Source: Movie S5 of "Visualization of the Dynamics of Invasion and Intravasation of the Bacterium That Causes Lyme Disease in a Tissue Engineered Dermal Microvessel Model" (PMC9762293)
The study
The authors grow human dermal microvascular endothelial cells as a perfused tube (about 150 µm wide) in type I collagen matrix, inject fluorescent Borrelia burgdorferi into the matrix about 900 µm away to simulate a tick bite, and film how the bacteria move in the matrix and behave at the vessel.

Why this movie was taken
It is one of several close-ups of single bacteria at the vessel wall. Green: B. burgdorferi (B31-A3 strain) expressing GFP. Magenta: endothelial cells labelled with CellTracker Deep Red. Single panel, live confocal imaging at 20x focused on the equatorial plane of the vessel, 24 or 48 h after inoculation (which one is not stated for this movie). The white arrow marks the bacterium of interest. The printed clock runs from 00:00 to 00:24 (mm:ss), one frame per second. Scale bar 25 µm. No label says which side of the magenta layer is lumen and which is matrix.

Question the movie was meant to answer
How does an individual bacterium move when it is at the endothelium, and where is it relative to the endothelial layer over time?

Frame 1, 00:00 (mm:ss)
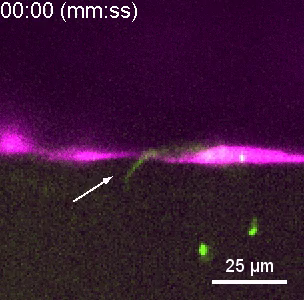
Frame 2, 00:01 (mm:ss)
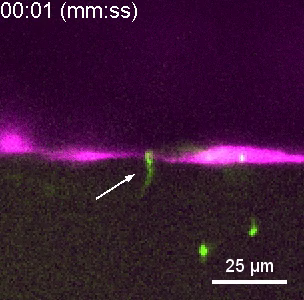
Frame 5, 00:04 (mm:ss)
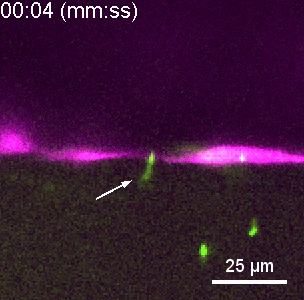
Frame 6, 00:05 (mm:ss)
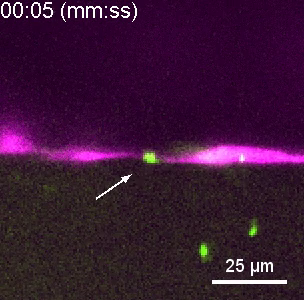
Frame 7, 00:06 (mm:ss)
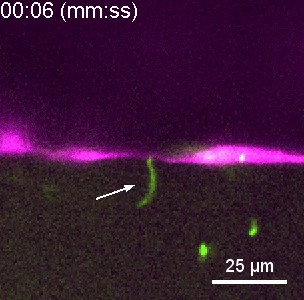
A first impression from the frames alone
The first frame resembles the crossing posture, so the bacterium may have been partly through, withdrawn and re-entered. Frames: at 00:00 a thin, dim body slants from the matrix to the wall and bends, with fainter GFP continuing along the presumed luminal face toward the same neighbouring cell. At 00:01 the GFP next to the contact fades. At 00:21 a similar bent layout returns at the same place. Inference: the passage may already have existed at 00:00, making the next 20 s a withdrawal and re-entry rather than a search before first penetration. Reversible crossing would change what counts as a transmigration event and its measured duration. The persistent haze beside the neighbouring cell makes the first frame ambiguous.

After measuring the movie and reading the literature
Lyme bacteria can back out while entering vessels
A Lyme bacterium may already have had its tip through the wall of an artificial blood vessel when the clip starts and pulled back before crossing; of three comparable companion clips, one shows a bacterium sliding fully back out before finally entering and one shows a partial slide back.

A spirochete entering a vessel must push a 10-20 µm body through a gap between endothelial cells. The source paper describes search in the matrix, then a quick passage. The first reader asked whether the bacterium in Movie S5 was already partly through at the first frame.

What cannot be tested comes first: there is no depth information, no earlier footage and no junction marker, so the lumen cannot be told from the inside of the junction.

The pixel observation holds. With the stable haze subtracted, frame 1 keeps a 5 µm band continuous with the slanted body, about ten noise SDs above empty regions, largely gone by frame 2. The same measure finds the real crossing in frames 22-24. Body and later passage cross the wall within 3 px of each other, at the magenta minimum.

Resemblance is not identity. The frame 1 arm lies 1.0 µm above the highest of eight wall-coil frames, but 1.3-1.8 µm less luminal than the real crossing, and is shorter and blurrier. That favours an emerging tip without proving it; I give 50%. By frames 7 and 20 nearly the whole body is in the matrix, so if the tip was through, it withdrew.

Companion movies say more. In S4 one bacterium's luminal signal crosses threshold in frame 70, is lost in 71, back in 72, lost in 73, back in 74-78, lost in 79-80, back in 81, lost in 82 and stays from 83 to 165, while the matrix signal moves oppositely (r = -0.90). Two of these dips (71, 73) are full returns to the matrix; the others reach only the wall. S4 is defocused, about 4 µm wide. In S6 a sharp 20 µm luminal arm vanishes for one frame (47, 2, 52), yet the body keeps its foothold in the lumen: a partial retreat. S3, a direct passage, shows none in its two luminal frames; S7 cannot test it. So retreat appears in 2 of 3 testable companions, full retreat in 1 of 3. Its cause is untested.

The paper reports back-and-forth before transmigration and rear tethering after it; I found no withdrawal after luminal entry, and Fig. 3c skips the S4 retreats. Fig. S5a shows this field at 59-70 s; by-eye matching suggests 7 s between frames that the movie clock separates by 1 s, so durations are unsafe.

Reciprocal sliding across endothelium is known for spirochetes leaving mouse venules. Reversible entry is a new case of that behaviour: partial retreat is well seen in one bacterium, full retreat rests on one defocused bacterium, and this movie's first frame is only suggestive.

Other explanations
(1) Body in or along the junction/wall, not reaching lumen, about 0.30. For: only 1.0 µm above the highest wall coil and 1.6 µm above the wall centre, with a 3.1 µm wide profile; less luminal than the real crossing. Against: outside the range of all eight wall-coil frames. (2) Out-of-plane body under the curved wall projecting as luminal, about 0.10. For: dim body (22.8k vs about 26-36k) and blurred arm. Against: for a 75 µm radius tube a 1.6 µm shift needs about 15 µm out of plane (geometry, inference), beyond the stated depth of field of about 4.3 µm (Fig. 1 legend), while the matrix part is sharp (1.9 µm). (3) Second out-of-focus bacterium or shifting haze, about 0.10. For: a patch at x195-225 is raised in frame 1 (11.3) and such patches move in frames 17-22. Against: the residual joins the body, with a gap at x172-192. (4) Noise, drift, compression: excluded (about 10 SD; drift at most 0.3 px).

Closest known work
Nearest: PMC2408724 (passages opened): in live mice, B. burgdorferi leaving venules shows 'reciprocal translational motility' with little net displacement in mid-escape, mostly at junctions; one cell travelled 610 µm for 19.7 µm net. Same: to-and-fro sliding while spanning endothelium. Different: outward, not inward. Left as new: the same for entry into a vessel, and a complete return to the matrix (1 bacterium). PMC7434897 (passages opened): Leptospira with one end in gel reverses more often; trial-and-error penetration; agar, other genus. PMC12061299 (passages opened): related 3D microvessel, extravasation taking minutes; no withdrawal in passages found. PMC11792520 (passages opened): transcellular route in monolayers; no withdrawal in passages found. PMC4686178 and PMC12546650: search listing only, not opened.

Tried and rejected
A luminal-box z-score alone was not specific (wall coils in frames 4, 13, 18, 19), so arm height was compared with all eight wall-coil frames. Per-column threshold counts in S4 and S6 were noisy; replaced by boxes and top edges. S4 width fits failed in frames 75, 77, 78, 86; only 72, 74 and 83 (3.7-4.8 µm) are used. My first report put S4 frames 79-82 with the retreats to wall or matrix; they are now counted only as retreats to the wall, and frame 81 is luminal. Drift and duplicate frames were checked. Frame differences could not show whether frames were dropped.

